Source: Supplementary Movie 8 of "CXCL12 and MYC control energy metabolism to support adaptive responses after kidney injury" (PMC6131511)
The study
The authors use a two-photon laser to destroy a stretch of the pronephric duct (the tubule of the embryonic kidney) in living zebrafish embryos, film what follows, and test which genes matter. During normal development the duct cells migrate collectively from posterior to anterior.

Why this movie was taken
It is part of the test of myca, a zebrafish homologue of Myc. The embryo has myca knocked down with a morpholino; the paper describes this injury test in 2-day-old embryos. Which of the two myca morpholinos was used is not stated for this movie. Green is the pronephric duct; the exact transgene is not named for this movie, but the study uses GFP lines marking duct cells. Single panel, a 3D rendering of confocal stacks with X, Y and Z axes in µm. The methods say the cranial side is on the left in all movies. The printed clock (hours:minutes) runs from 00:00 to 04:13 h over 77 frames, about 3.3 min apart. The gap between the two green pieces is the laser-ablated region.

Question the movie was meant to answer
How do the two duct ends on either side of a laser injury behave over time when myca is knocked down?

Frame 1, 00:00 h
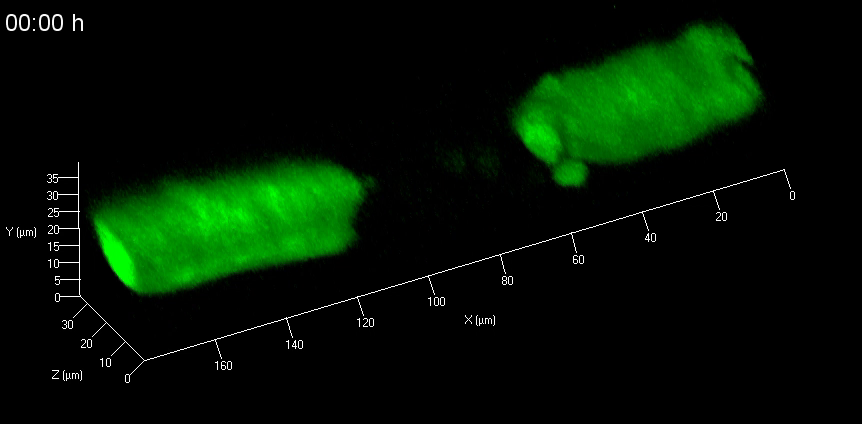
The pronephric duct is a single-layered epithelial tube that carries filtrate from the embryonic kidney to the cloaca, modifying it on the way. Its cells stay joined by junctions around a lumen while the whole sheet migrates from posterior to anterior. Other work on zebrafish links this migration to luminal fluid flow and gives it a pace of about 2–6 µm/h [PMC3399848].

The laser has broken that continuity, so the cells at each cut end have lost neighbours, and flow through this stretch is presumably interrupted. The experiment asks whether the two ends can still advance and rejoin when myca is reduced. Myca is a Myc-family transcription factor, and in other systems Myc proteins promote growth, biosynthesis and proliferation. Without an uninjected control here, this movie alone cannot assign any behaviour to the knockdown.

At the start, the two GFP-marked stumps both keep a thick, tubular form, separated by roughly 40 µm with no cellular bridge. Two very faint patches in the gap are probably remnants of ablated cells. One stump has a ragged cut edge with a tiny projection, while the other carries a rounded bleb, probably a damaged or dying cell. The methods' orientation rule would make the ragged stump the anterior one. However, this rendering's X scale runs backwards, as if the duct were viewed from its other face, so which stump is anterior is not certain. The stumps' far ends are limits of the imaged volume, not wounds.

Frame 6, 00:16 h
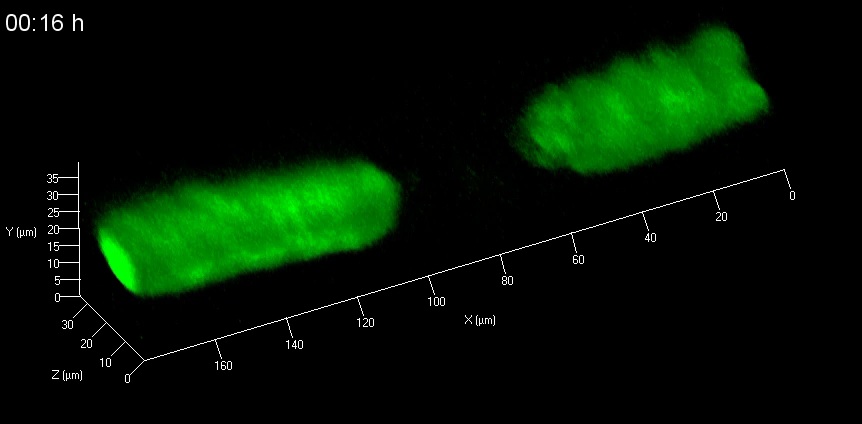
Both stumps are clearing damaged material, but only the ragged one gains ground, so I call it the advancing stump from here. Its ragged edge smooths into a rounded dome, suggesting that the surviving cells have drawn together over the cut. That edge also moves about 10 µm into the gap, mostly in the first 13 minutes, leaving roughly 35 µm.

This pace, over 30 µm/h, is several times faster than tubule cells moved in another zebrafish laser-injury study, about 7 µm/h over the first two hours [PMC4092191]. Spreading of the edge cells could contribute, but so could passive relaxation of the tissue, a shift of the whole duct, or swelling of a sealed stump by trapped fluid. The GFP outline cannot separate these. Whether the advance runs with or against the duct's normal migration depends on which stump is anterior: with it if the advancing stump is posterior, against it if anterior.

The opposite stump's cut edge barely advances. Two rounded bodies hang from it at 00:03, one remains at 00:06, and neither is distinct by 00:13, which supports the idea of injured cells being shed or breaking down. Engulfment by unlabelled phagocytes is possible but not visible. The faint remnants in the gap have also almost faded.

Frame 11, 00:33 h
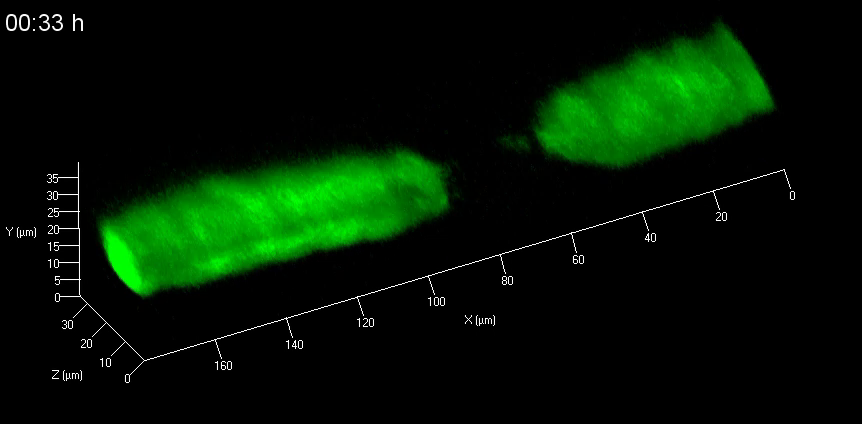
The advancing stump is now extending into the wound steadily. Its cut edge advances about 13 µm in 17 minutes and narrows the gap to roughly 25 µm. The mottled GFP pattern well behind the edge moves the same way by about 5 µm, so the edge is both carried forward by the tissue behind it and stretched ahead of it. Passive relaxation should slow with time, and swelling by trapped fluid should make the tip bulge. Instead the tip tapers without slowing, so active spreading or migration of the edge cells gains support.

By 00:33 the rounded dome has become more angular, with small irregular projections that could be protrusions of leading cells, though they are near the limit of resolution. A GFP-poor area deepens just behind the tip from 00:23, perhaps where cells are thinning as they stretch, or where the lumen lies behind a thin wall.

The opposite stump does not answer this advance: it moves away from the wound. Its internal pattern and its cut edge both shift back by about 4 µm, in the direction the advancing stump is travelling, so the retreat is not just lost debris. Either the duct or sample shifted as a whole, or this stump's cells kept their normal migration instead of turning toward the wound. The second reading would make it the anterior stump, and the advancing one posterior. A faint wisp of GFP also trails from its tip.

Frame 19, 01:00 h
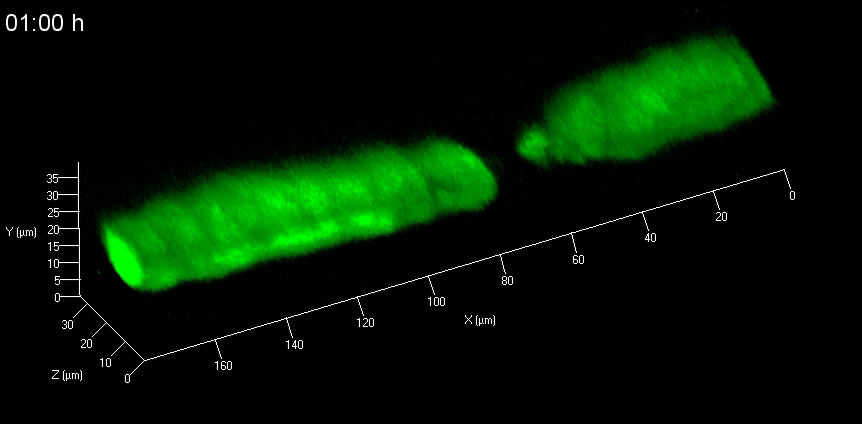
The duct's two ends have nearly met, and the advancing stump still does most of the work. Its edge advances about another 12 µm, leaving a gap of under 10 µm. It keeps up roughly 0.55 µm/min until 00:50, then drops to about half that. Tissue well behind the edge has moved forward only about 12 µm since the start, against more than 35 µm at the tip, so the leading part of this stump has roughly doubled in length. Its cells have probably stretched or slid past one another, while followers were carried in from outside the imaged volume.

As it moves, this tip loses its irregular projections and becomes a smooth, GFP-rich cap with a crease behind it. The leading cells may be pulling together into a compact group, perhaps sealing the cut. A rounded tip also means that fluid pressure, which I had discounted, could contribute.

The body of the opposite stump has meanwhile shifted a further 2–3 µm away from the wound. Only its tip responds, extending a narrow point about 5 µm into the gap by 00:50. The point then stalls and rounds into a knob on a thin neck. It could be a leading cell reaching into the wound, or an injured cell being extruded. Because it emerges where the faint wisp lay, the wisp may have been part of this extension rather than shed debris.

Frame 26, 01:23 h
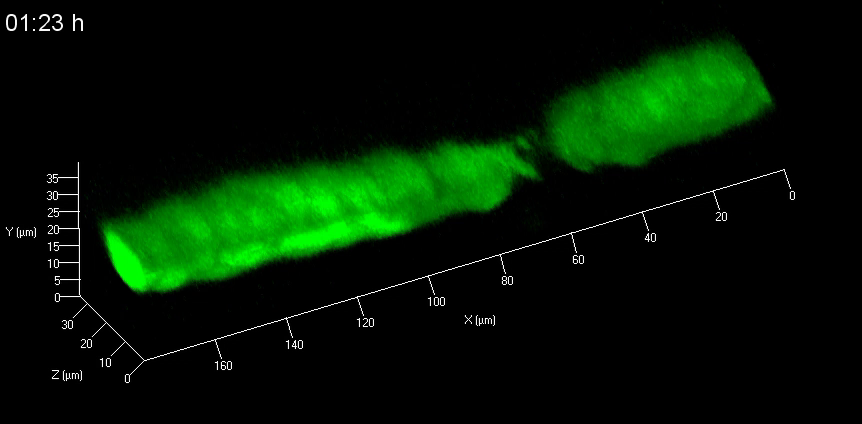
The opposite stump loses the cell or fragment at its tip, and the advancing stump reaches it while the duct itself stays open. The knob becomes notched by 01:06. At 01:10–01:13 a short GFP bridge links it to the advancing stump just as its neck to the opposite stump fades, and by 01:16 it stands nearly free of both, ragged and hollow-looking. A healthy leading cell would be expected to stay attached to its followers, so I now favour an injured cell being extruded and breaking up. An unlabelled phagocyte could be handling it, but none is visible.

The advancing edge creeps only 3–4 µm by about 01:16, then almost stalls. It touches the fragment again by 01:20, and by 01:23 its smooth cap is drawn out toward it, with GFP continuous between them. The leading cells may be sending out protrusions, adhering to the debris or engulfing it; overlap in the 3D view could also mimic contact.

The opposite stump's main edge has not advanced, though its body has stopped moving away from the wound. A gap of a few micrometres still separates it from these projections, so the ends have not rejoined.

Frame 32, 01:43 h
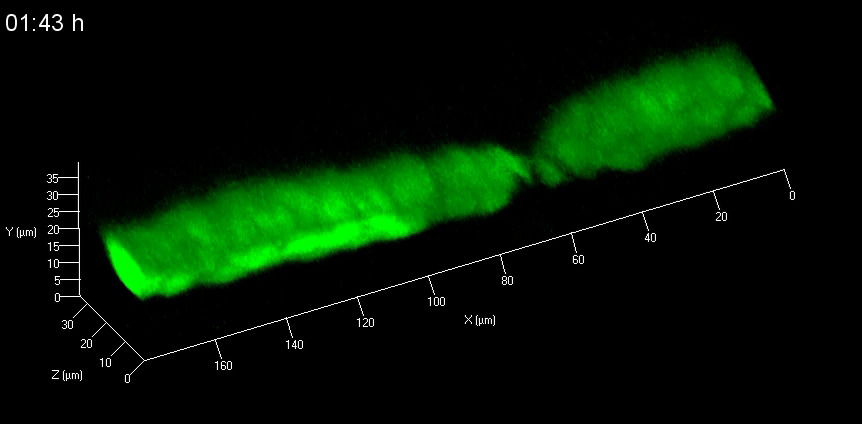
The duct's two ends make their first apparent direct contact, through a thin strand rather than a rejoined tube. Until 01:36 the advancing stump's main edge stays almost stationary while its tip reorganises: the ragged, looped material merges into a compact hook that points into the wound. This fits leading cells gathering in or engulfing the fragment, although collapse of the debris against them would look similar.

By 01:40, a single frame later, a slender GFP-positive link spans the last few micrometres to one side of the opposite stump, and it persists at 01:43. Such speed suits a thin protrusion better than advance of whole cells. Either stump could have sent it, because the part nearer the opposite stump is knobby and partly set off by a notch; it could also be displaced debris, or overlap in the 3D view.

The opposite stump's main edge still gains little ground, but its tissue has begun to creep back toward the wound, by about 1 µm, while the other stump's tissue keeps moving forward. A drift of the whole sample could not move the two in opposite directions, so some real convergence has started. A strand this narrow shows neither new junctions nor a continuous lumen, so flow has probably not been restored.

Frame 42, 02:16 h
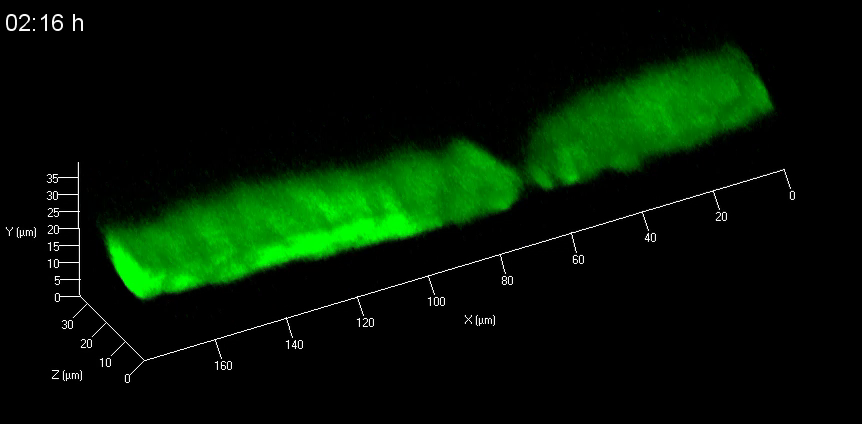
The apparent contact between the stumps does not become a repair: the strand first strengthens, then breaks down. By 01:53 the hook on the advancing tip is a slender spindle, which by 02:00 is thinner and lies closer to the opposite stump. At 02:00–02:06 GFP runs through this link about as strongly as through the opposite stump itself. By 02:13–02:16 it has fallen to about half, leaving a narrow, dim cleft of 2–3 µm. I now doubt that the advancing cells engulfed this material; it was more likely debris or a dying cell in the gap, though a retracting protrusion would look similar.

As the spindle fades, a compact GFP-rich spot forms on the near edge of the opposite stump, brightest around 02:06–02:10, then becomes less distinct beside a small knob. Its cells may be taking up the remnant, or one of them may be rounding up and dying.

The advancing edge gains only about 2 µm, but its upper shoulder draws back about 3 µm late, leaving a wedge aimed at the opposite stump. Its leading cells may be reorganising for another attempt at contact. The opposite stump helps a little: its tissue moves about 2 µm toward the wound, so the ends still converge slowly.

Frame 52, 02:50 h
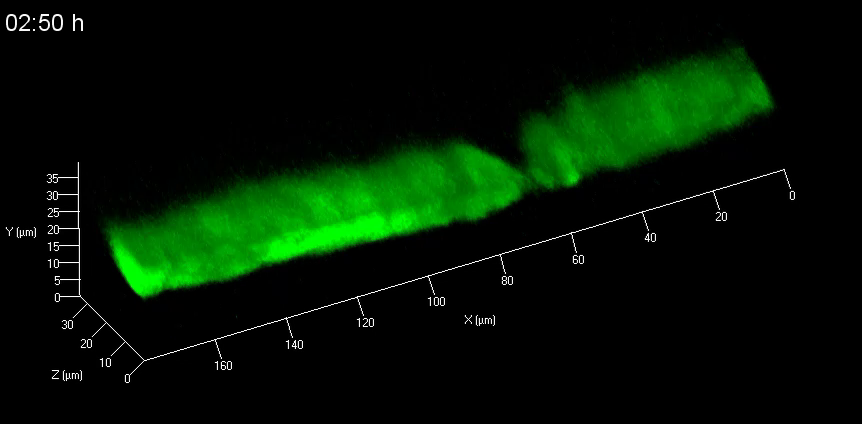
The two stumps regain a narrow contact, while the opposite stump, until now the quieter partner, reshapes most. By 02:23 a thin spike from the advancing tip reaches the knobs on the opposite edge. The link strengthens until 02:33–02:40, when its GFP matches that of the opposite stump, then weakens again by 02:50. Repeated contact suggests the tip cells are still probing, though the advancing edge gains at most 1 µm. The link remains far narrower than the duct, so a shared lumen is unlikely.

The opposite stump now does more of the closing. The upper part of its cut face moves about 4 µm into the wound and its tissue follows by about 1 µm, so much of this is a change of shape at the end. From about 02:33 its smooth dome becomes lobed, and by 02:50 a notch and a GFP-poor furrow set off its last 10 µm or so. The edge cells may be rounding up and loosening from their followers, either to move into the wound or because they are damaged. The GFP-rich spot beside the contact persists throughout; it could be a compacted living cell, a dying one or ingested debris.

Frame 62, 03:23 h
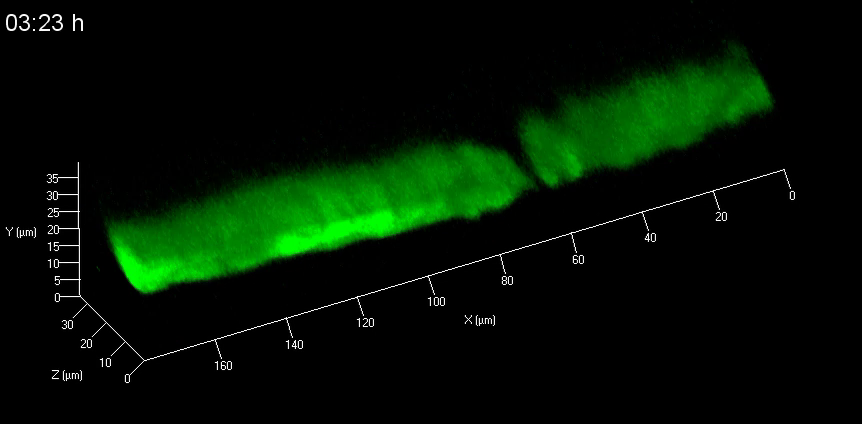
The duct's two ends now lie almost face to face, but they have not fused. The low link between them thins by about 03:00, and from 03:03 a narrow dark cleft, only 1–2 µm wide at its closest, separates the stumps. The second contact was therefore also transient, or too slight to anchor lasting junctions. Adhesions finer than the imaging resolves could still exist.

The advancing stump creeps on. Its tip gains roughly 2–3 µm and its drawn-back shoulder fills out slightly. Tissue far behind moves forward by a similar 2 µm, so cells behind the spike are catching up at about 4 µm/h, within the range of normal duct migration in other work [PMC3399848], though fluid pressure could also round this end.

The opposite stump's low knobs become less prominent, leaving a slanted face that roughly matches the other one. Its terminal segment stays set off by a furrow that softens by 03:23, and it neither detaches nor advances. That weakens my suggestion that these cells were loosening. The GFP-rich spot spreads and dims; a dying cell, dispersing debris or bleaching could explain this.

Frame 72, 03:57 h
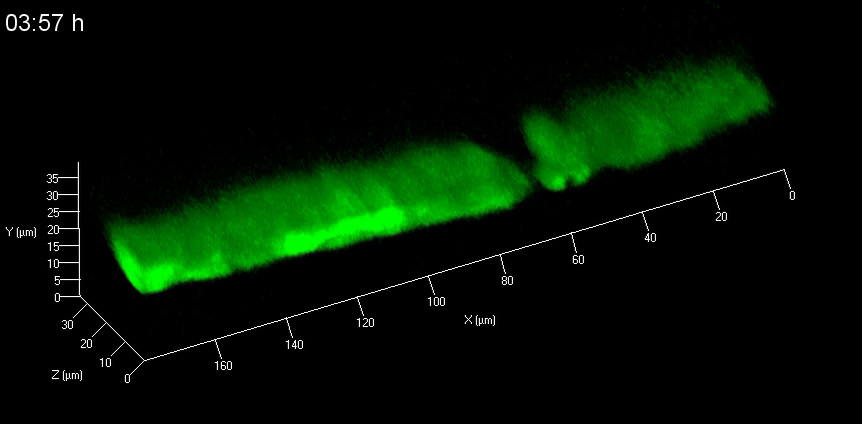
The opposite stump's end cells are rounding up and separating further from their followers, while the duct remains unjoined. From about 03:33 the furrow behind the terminal segment deepens, especially on its upper side, and the segment narrows at mid-height. My 03:23 reading that loosening had become less likely was therefore premature. Two lobes along its lower edge become rounder and more GFP-rich, the rear one peaking near 03:47 and the front one brighter by 03:57. Blebbing or dying cells would fit, but living cells contracting as they rearrange could look similar. The segment is still attached and does not move into the wound, so migration remains unsupported.

The advancing stump bridges the cleft at 03:33, when GFP across it briefly matches the opposite stump's, but a dark line of 1–2 µm is plain again by 03:50. Its tip makes no lasting gain, although tissue behind it still moves forward by 1–2 µm; its shoulder flattens into a wedge, suggesting that arriving cells are reshaping this end rather than advancing it. Proximity alone is evidently not producing a stable, tube-wide connection here, though without a control that cannot be attributed to myca loss.

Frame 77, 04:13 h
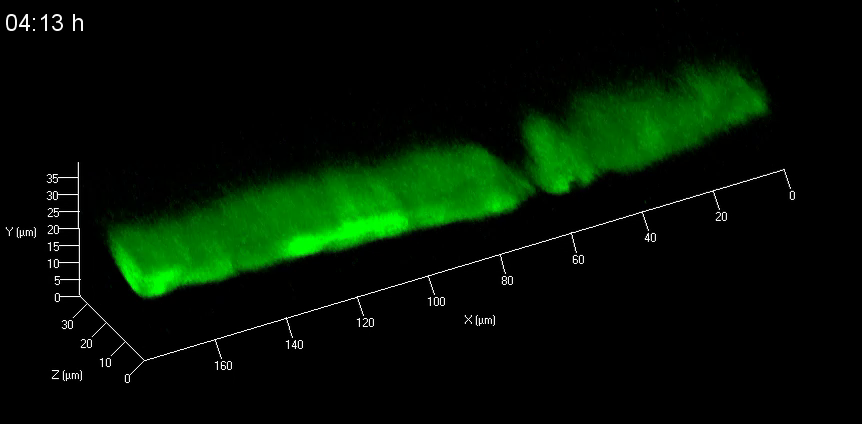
The duct ends the movie with its two stumps almost touching but not rebuilt as one tube. The advancing stump's low tip edges forward about 1–2 µm and by 04:13 meets, or nearly meets, the opposite end cells. GFP across this point is only about half that of the opposite stump, weaker than in the earlier transient contacts, and above it the wedge-shaped notch stays open, so a shared wall and lumen are unlikely.

The opposite end cells stay attached and make no clear advance, while the upper furrow behind them remains deep. Their two rounded lobes dim and flatten, the rear one most, which weakens my reading of progressive blebbing or death; contraction or rearrangement by living cells now fits at least as well.

Overall, the advancing stump crossed most of the roughly 40 µm gap in the first hour, then crept on at about 3 µm/h. The opposite stump's tissue first moved 7–8 µm away from the wound, recovered only about half of that by 03:23, and never became an active partner. If that stump is the anterior one, as its early movement suggests, the defect here is an end that did not reverse effectively, and a contact that did not hold. Reduced myca could contribute to both, but so could injury severity or too little time; only matched controls could tell.

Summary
The pronephric duct is an epithelial tube whose joined cells enclose a lumen, conduct filtrate and normally migrate toward the head. Laser injury left two stumps about 40 µm apart. One stump advanced by roughly 35 µm in the first hour, at about 0.55 µm/min until 00:50, then slowed to about 3 µm/h. Its followers moved too, by about 12 µm in that hour, while its leading part stretched to about twice its length. Fluid pressure and some shift of the whole sample could have helped.

The opposite stump's tissue moved 7–8 µm the same way, away from the wound, in the first hour, then came back only about 4 µm by 03:23. It lost a cell or fragment, probably damaged, at 01:10–01:16. Its cut face returned near its starting position by 02:50, partly by changing shape.

Narrow apparent contacts were strongest at 02:00–02:06, 02:33–02:40 and 03:33, and each weakened within minutes. By 03:57 a deep furrow set off the opposite stump's end cells. At 04:13 the stumps touched or nearly touched at a low point, without visibly rebuilding a full-width tube.

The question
The movie answers partly. In this myca-morpholino embryo one end crosses most of the wound quickly (00:00 to 01:00), while the other first moves away and makes almost no net advance. They meet only through thin, transient contacts and have no visible tube-wide connection at 04:13.

Which end is which matters. The methods' cranial-left rule would make the advancing stump anterior. But the reversed X scale, the shared early direction of both stumps, and the authors' legend, which says the proximal (anterior) cells failed to reverse, all fit the advancing stump being posterior. I think that more likely, though the movie has no landmark to prove it. The posterior side would then migrate in its normal direction, while the anterior side fails to turn effectively.

The effect of myca loss is not established by this movie: it has no matched control, and injury severity is unknown. In companion movies without knockdown, both flanks approach the wound (Movie 1), and an even wider gap, about 80 µm, closes in about 2.5 hours (Movie 6), but the reporters differ. GFP outlines also cannot show junctions, a lumen or flow.

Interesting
1. The advancing stump lengthens far more than it narrows. Its internal pattern shows two causes: followers are carried in from outside the imaged volume, and the leading part stretches. That both occur is fairly clear; whether cells elongate or slide past one another is not. Membrane and nuclear markers with single-cell tracking would separate these.

2. The opposite stump moves away from the wound before it creeps back. Normal migration that was never effectively reversed would explain it, as would a shift of the whole sample during the first hour; the later movement of the two stumps in opposite directions cannot be drift. An uninjured duct in the same field, or a fixed landmark, would decide.

3. Repeated contacts do not hold. The tip cells may fail to build cadherin junctions, or dying cells or matrix may lie between them. I am fairly confident that no broad connection forms, but less sure that each contact is physical, because the 3D view can hide gaps. Tagged cadherin, optical sections and a luminal dye would test this, with matched control and myca-rescue embryos.

